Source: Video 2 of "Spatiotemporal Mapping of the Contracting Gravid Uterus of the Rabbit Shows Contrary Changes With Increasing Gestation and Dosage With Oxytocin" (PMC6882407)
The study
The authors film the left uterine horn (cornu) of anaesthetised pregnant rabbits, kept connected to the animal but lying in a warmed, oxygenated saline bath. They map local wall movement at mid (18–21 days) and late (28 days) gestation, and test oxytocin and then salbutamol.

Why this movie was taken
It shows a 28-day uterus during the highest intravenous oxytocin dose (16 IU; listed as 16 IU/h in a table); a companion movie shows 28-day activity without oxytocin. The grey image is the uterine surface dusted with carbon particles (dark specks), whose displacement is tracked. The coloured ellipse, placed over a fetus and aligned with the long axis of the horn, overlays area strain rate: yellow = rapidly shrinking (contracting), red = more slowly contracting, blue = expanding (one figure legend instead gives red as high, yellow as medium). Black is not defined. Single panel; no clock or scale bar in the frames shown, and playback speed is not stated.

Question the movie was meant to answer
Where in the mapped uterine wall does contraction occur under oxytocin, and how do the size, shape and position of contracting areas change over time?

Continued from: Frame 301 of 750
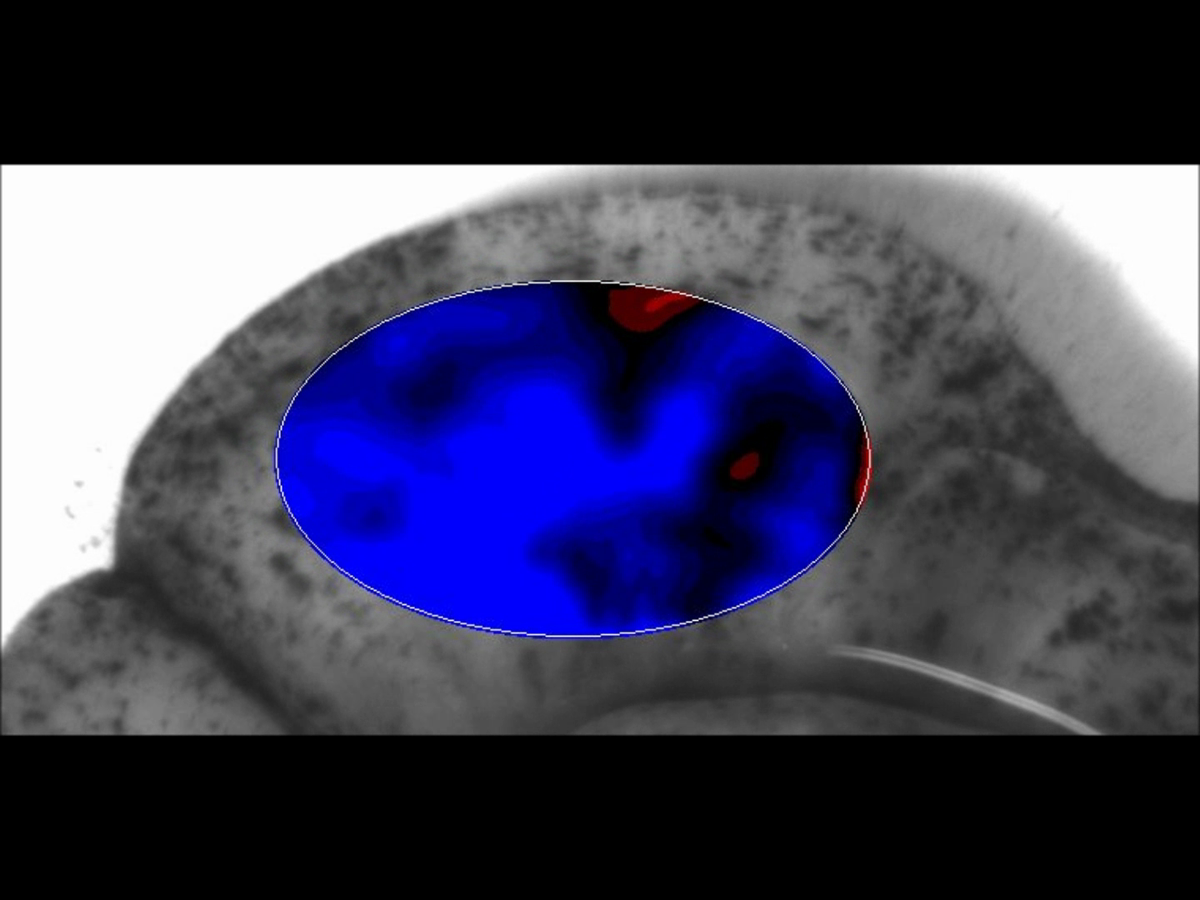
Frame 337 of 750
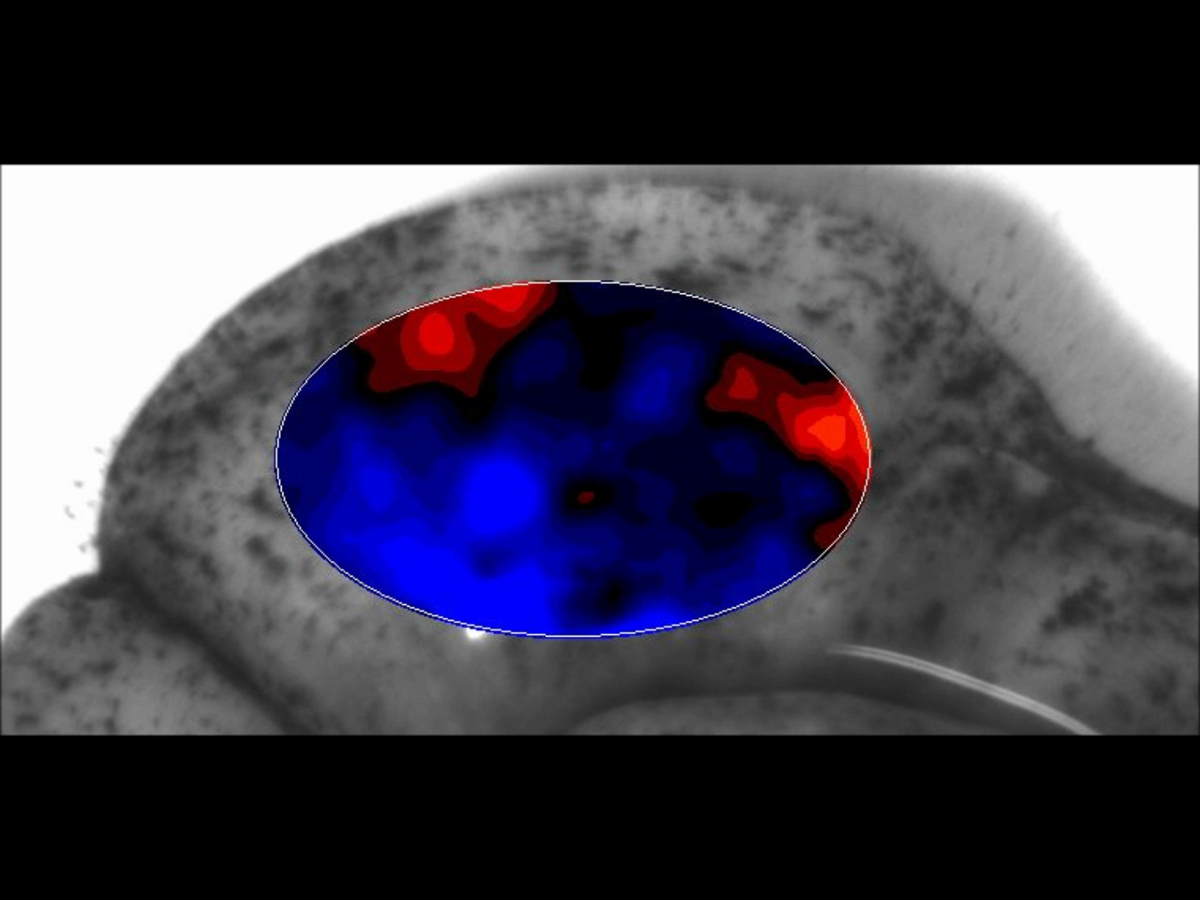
The myometrium is starting a new round of contraction from two separate sites while the last relaxation fades. The edge focus nearest the narrowing, which I had grouped with the failed efforts, persisted, intensified, dipped briefly and then spread inward in an arm toward one long margin. Its position suggests excitation entering from muscle beyond the map, although a local origin is possible. The previous mid-margin focus faded, and new shortening then arose along the same margin closer to the rounded end, broke into foci and merged into a broad patch.

These are the same general regions that led the earlier contraction, again with the narrowing end first, which hints at favoured initiation sites, but two cycles are few. Between them the wall has slowed to weak expansion, and tiny mid-wall foci flicker without spreading. Strong lengthening survives mainly toward the opposite margin, and the rounded end still bulges outward, so refilling overlaps with re-excitation.

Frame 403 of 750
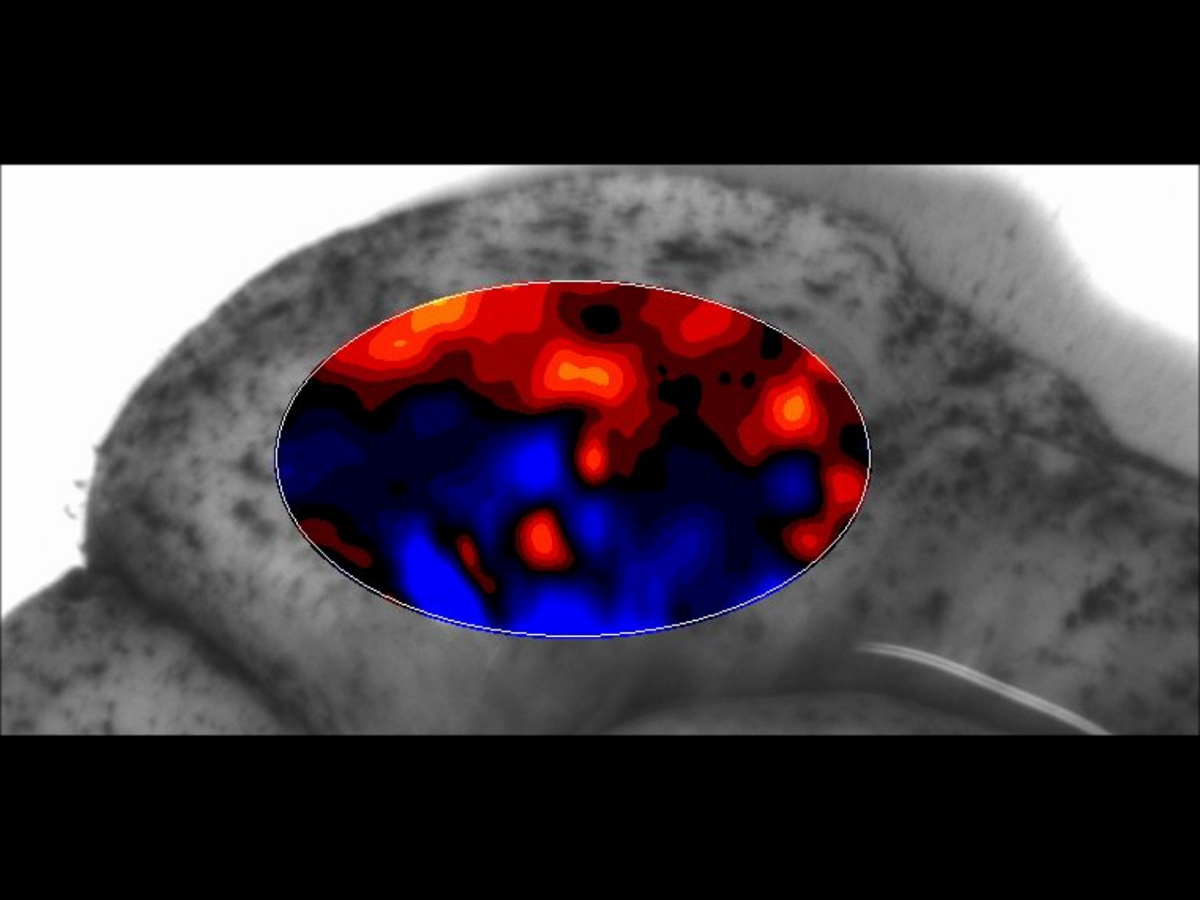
The myometrium is building its second contraction mainly along one long margin, while much of the opposite wall still lengthens. The marginal patch extended toward the narrowing, taking in small foci until a continuous band joined the two starting regions. The narrowing-end focus weakened during this advance and strengthened again afterward, so it looks less like an equal leader than I suggested. Excitation probably ran along coupled longitudinal bundles, though foci ahead of the edge suggest local firing too.

One mid-wall spot I described as flickering instead persisted and grew, linking with a second focus toward the opposite margin. The band then widened inward to meet it as the pair separated, and its fastest marginal shortening eased. Continued outward bulging at the rounded end suggests contents are being displaced into slack wall. A brief, intense focus on the opposite margin lay near a moving glare and may be a tracking error. Unlike the first contraction, recruitment remains lopsided.

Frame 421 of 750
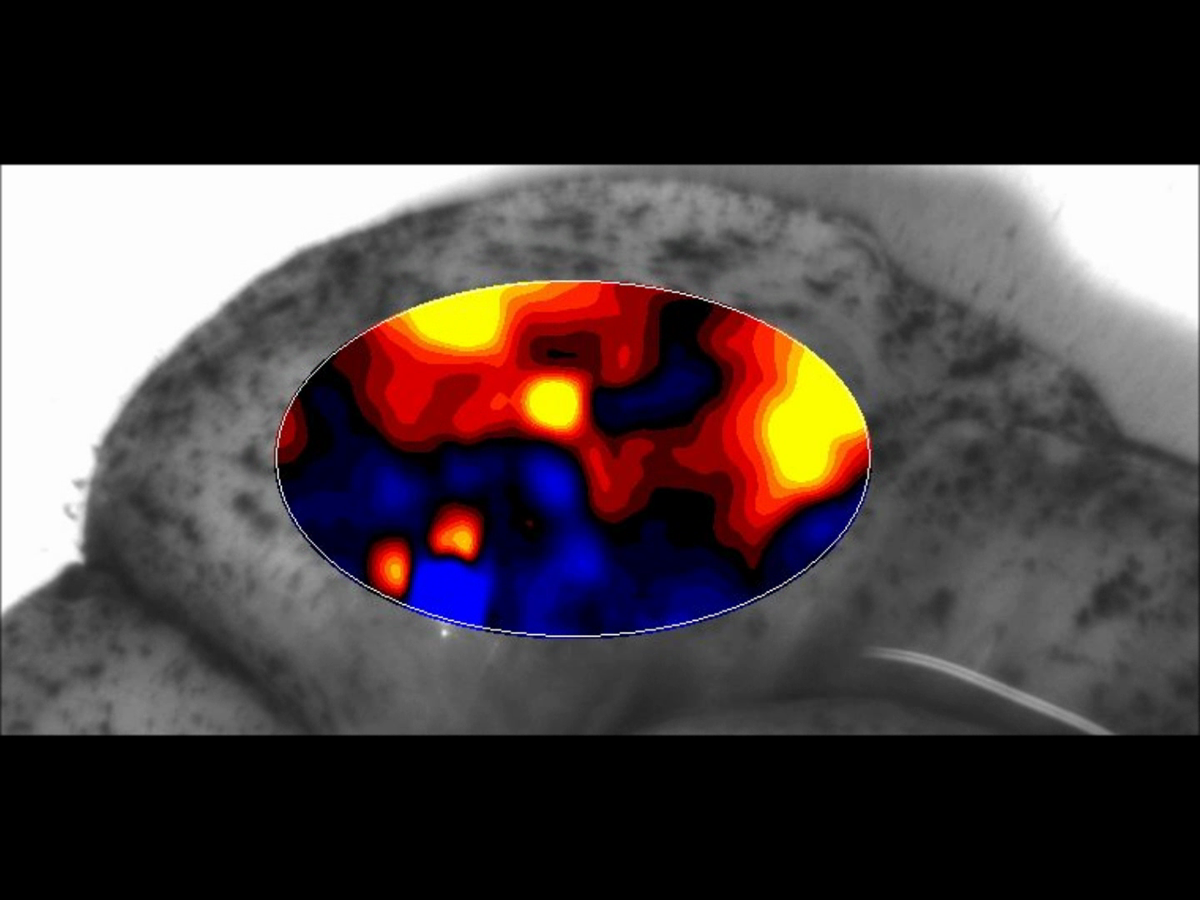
The myometrium is strengthening its second contraction at separate centres instead of spreading it smoothly along the margin. Muscle near the narrowing first lost its small foci toward the opposite margin while its leading-margin side kept shortening slowly. It then strengthened sharply and spread inward and across the horn as a broad patch at the top of the scale. The marginal patch toward the rounded end also reached that rate, and a small mid-wall focus weakened before flaring nearby. My doubt about the narrowing end as an equal leader now looks premature.

Between these centres, the recently joined band slowed and a pocket began to lengthen weakly, while slow shortening reconnected the two sides through mid-wall. The pocket may be stretched by its strongly pulling neighbours, or its cells may have stopped firing; strain cannot distinguish these. Coupling probably permits alternative routes around it.

The opposite margin still mostly expands, so recruitment remains lopsided. The intense small foci there sit beside a glare and strong expansion, making tracking error plausible.

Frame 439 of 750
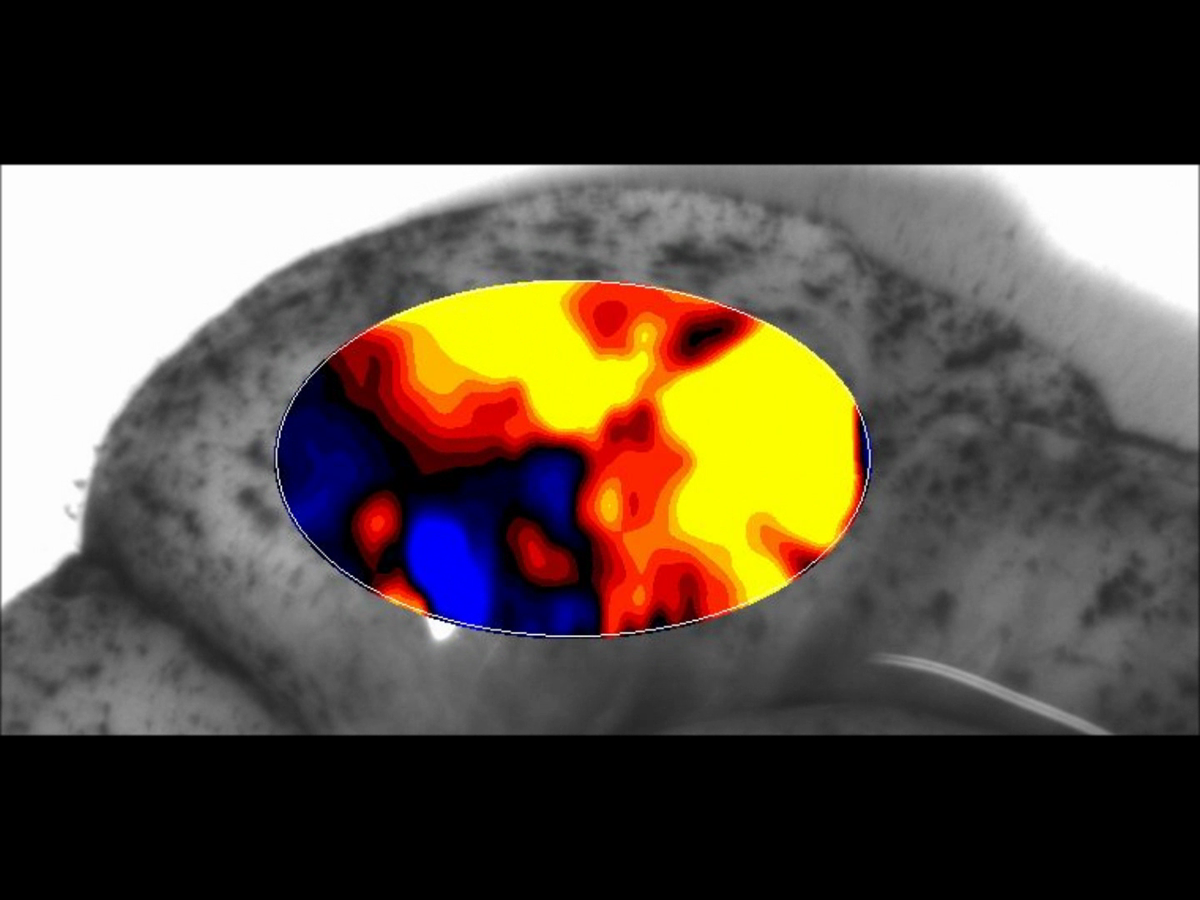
The myometrium has joined its separate centres into one large contraction, led by the narrowing end. Muscle there widened its fast-shortening patch inward, then across the horn to the opposite margin. Meanwhile, the marginal patch grew toward mid-wall and absorbed the small focus. The lengthening pocket between them first enlarged, then narrowed, split and began shortening, leaving only slow spots. It was therefore a temporary gap, probably cells that were stretched or late to reach threshold, rather than a lasting block.

Ahead of the main edge, a thin transverse line of slow shortening reached the opposite margin, intensified and was then engulfed. This again suggests local firing plus coupled spread, perhaps along circular bundles.

Recruitment is still uneven, but the divide has turned: muscle toward the rounded end on the opposite side still mostly lengthens, probably accommodating displaced contents. In the first contraction, the narrowing end was the last large area recruited, so oxytocin does not impose a fixed sequence. A sliver of expansion at its outer edge may be early relaxation or an edge effect.

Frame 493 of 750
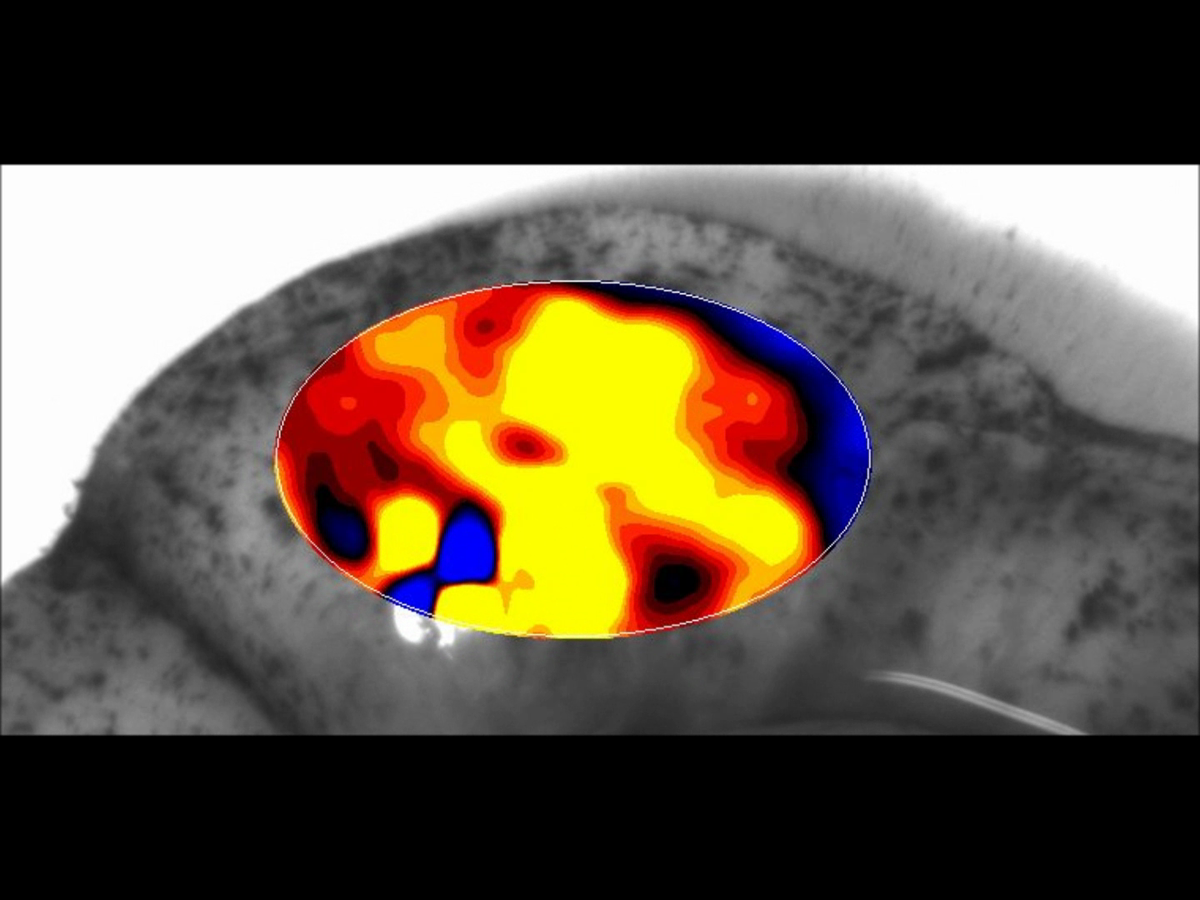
The myometrium carried its second contraction to a broad peak and is now starting to relax at the narrowing end while recruiting the rounded end. Fast shortening first filled the remaining gaps along the leading margin and across mid-wall, then held while the opposite margin joined and the rounded end switched from lengthening to slow shortening, beginning at the leading margin. The horn's outline has lowered and flattened, as expected if shortening accumulates.

The sliver of expansion at the narrowing edge now looks like early relaxation, because it persisted, widened and spread along the leading margin. Here the narrowing end relaxes first, whereas it held on longest in the first contraction. Activity is thus shifting toward the rounded end, probably through coupled spread combined with local repolarisation, although displaced contents could help stretch the relaxing end.

Slow spots are also opening inside the sheet, one deepening near the opposite margin, resembling the earlier break-up from within. The sharply alternating patches beside the enlarged glare are probably tracking errors.

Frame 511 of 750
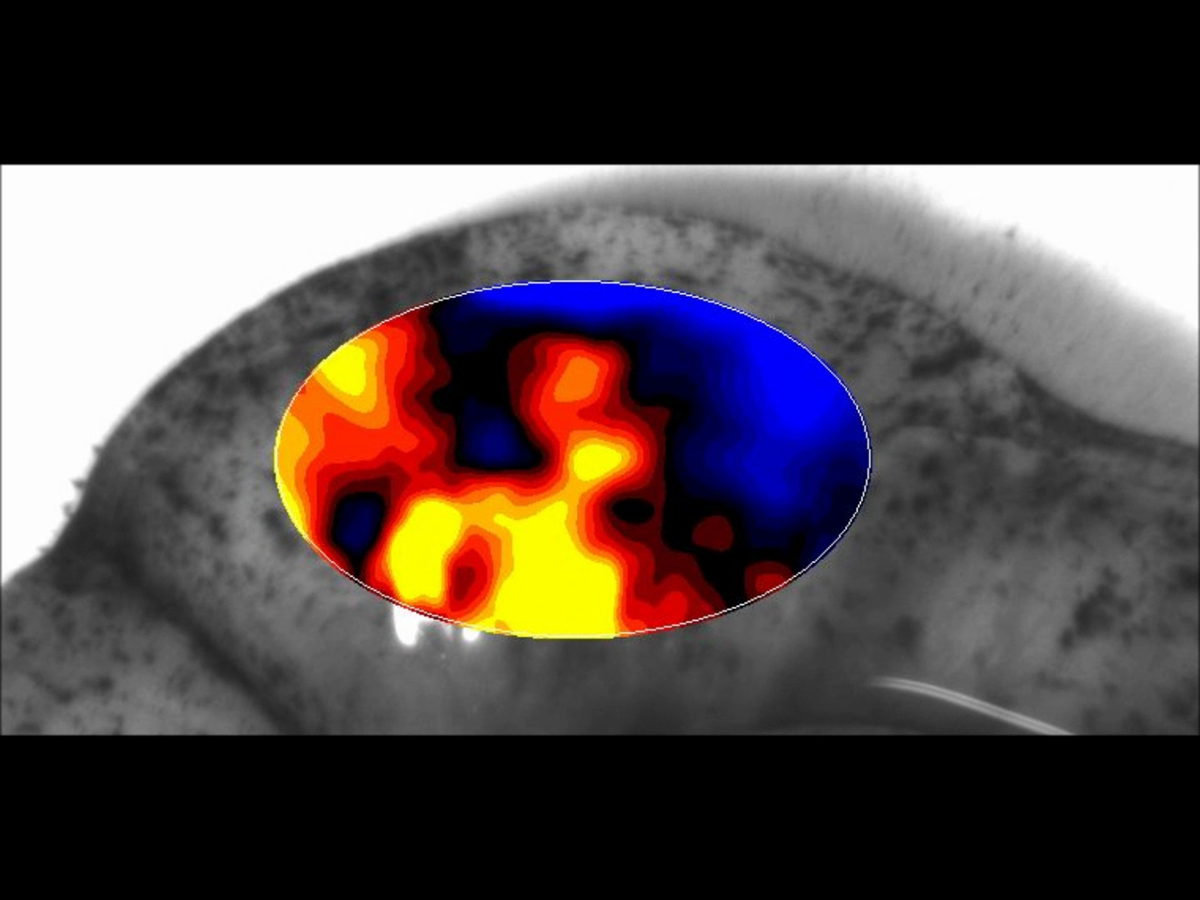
The myometrium is relaxing broadly from the narrowing end and leading margin, while the rounded end and mid-opposite margin keep shortening. Expansion at the narrowing edge strengthened, spread along the leading margin and then moved inward, cutting the fast-shortening centre down to a thin column. Ahead of this edge, the mid-wall slow spot turned to expansion, widened and became linked by nearly still wall to another weak zone at the leading margin. Relaxation again combines an advancing edge with local failure.

The leading margin was recruited early and is now among the first to relax, whereas later-joining muscle persists. That fits cells staying active for a limited time before repolarising and clearing calcium, although shortening at the rounded end, which has intensified at its tip, may also push contents beneath the slack wall.

The slow spot near the opposite margin did not become the breakup site I suggested: it briefly expanded, then shrank and resumed weak shortening. Beside the glare, the sharp alternation has largely gone, supporting a tracking error there.

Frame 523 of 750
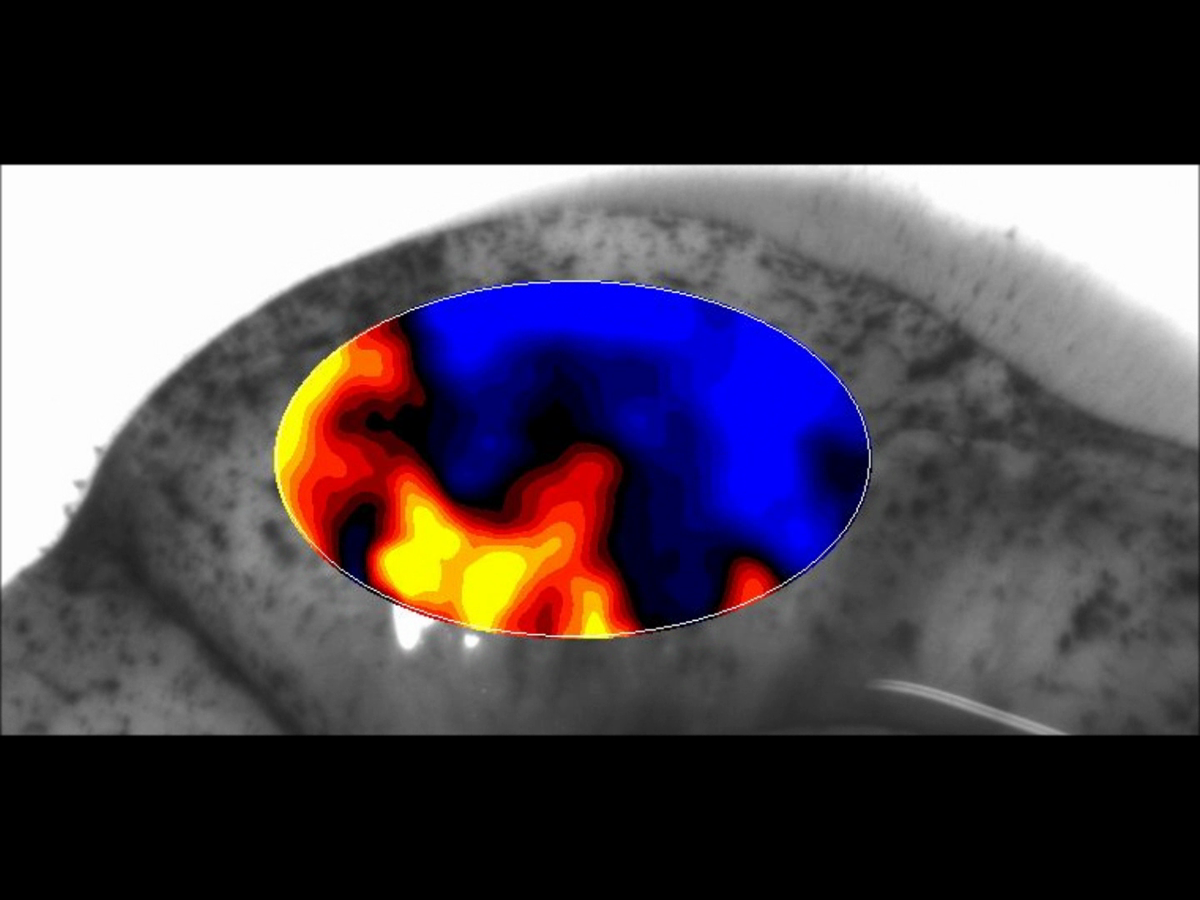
The myometrium's relaxation is now sweeping across the horn from the leading margin, leaving shortening mainly along the opposite margin and at the rounded tip. The mid-wall column lost its link toward the leading margin, weakened and shrank back toward the opposite margin, while the mid-wall expanding spot merged into the advancing domain. The fast-shortening area behind it thinned into separate centres, so even the late-recruited muscle is losing activity, probably as its cells repolarise and clear calcium.

The rounded end also slowed from its inner side, and a still notch now nearly divides it, leaving the fastest shortening in a rim at the tip. Because expansion strengthened as this contraction weakened, displacement of contents by the rounded end is less likely to be its main cause.

On the opposite margin near the narrowing, one weak remnant intensified as its neighbours relaxed and isolated it. It may be firing locally, but surrounding muscle is not following, perhaps because it is refractory.

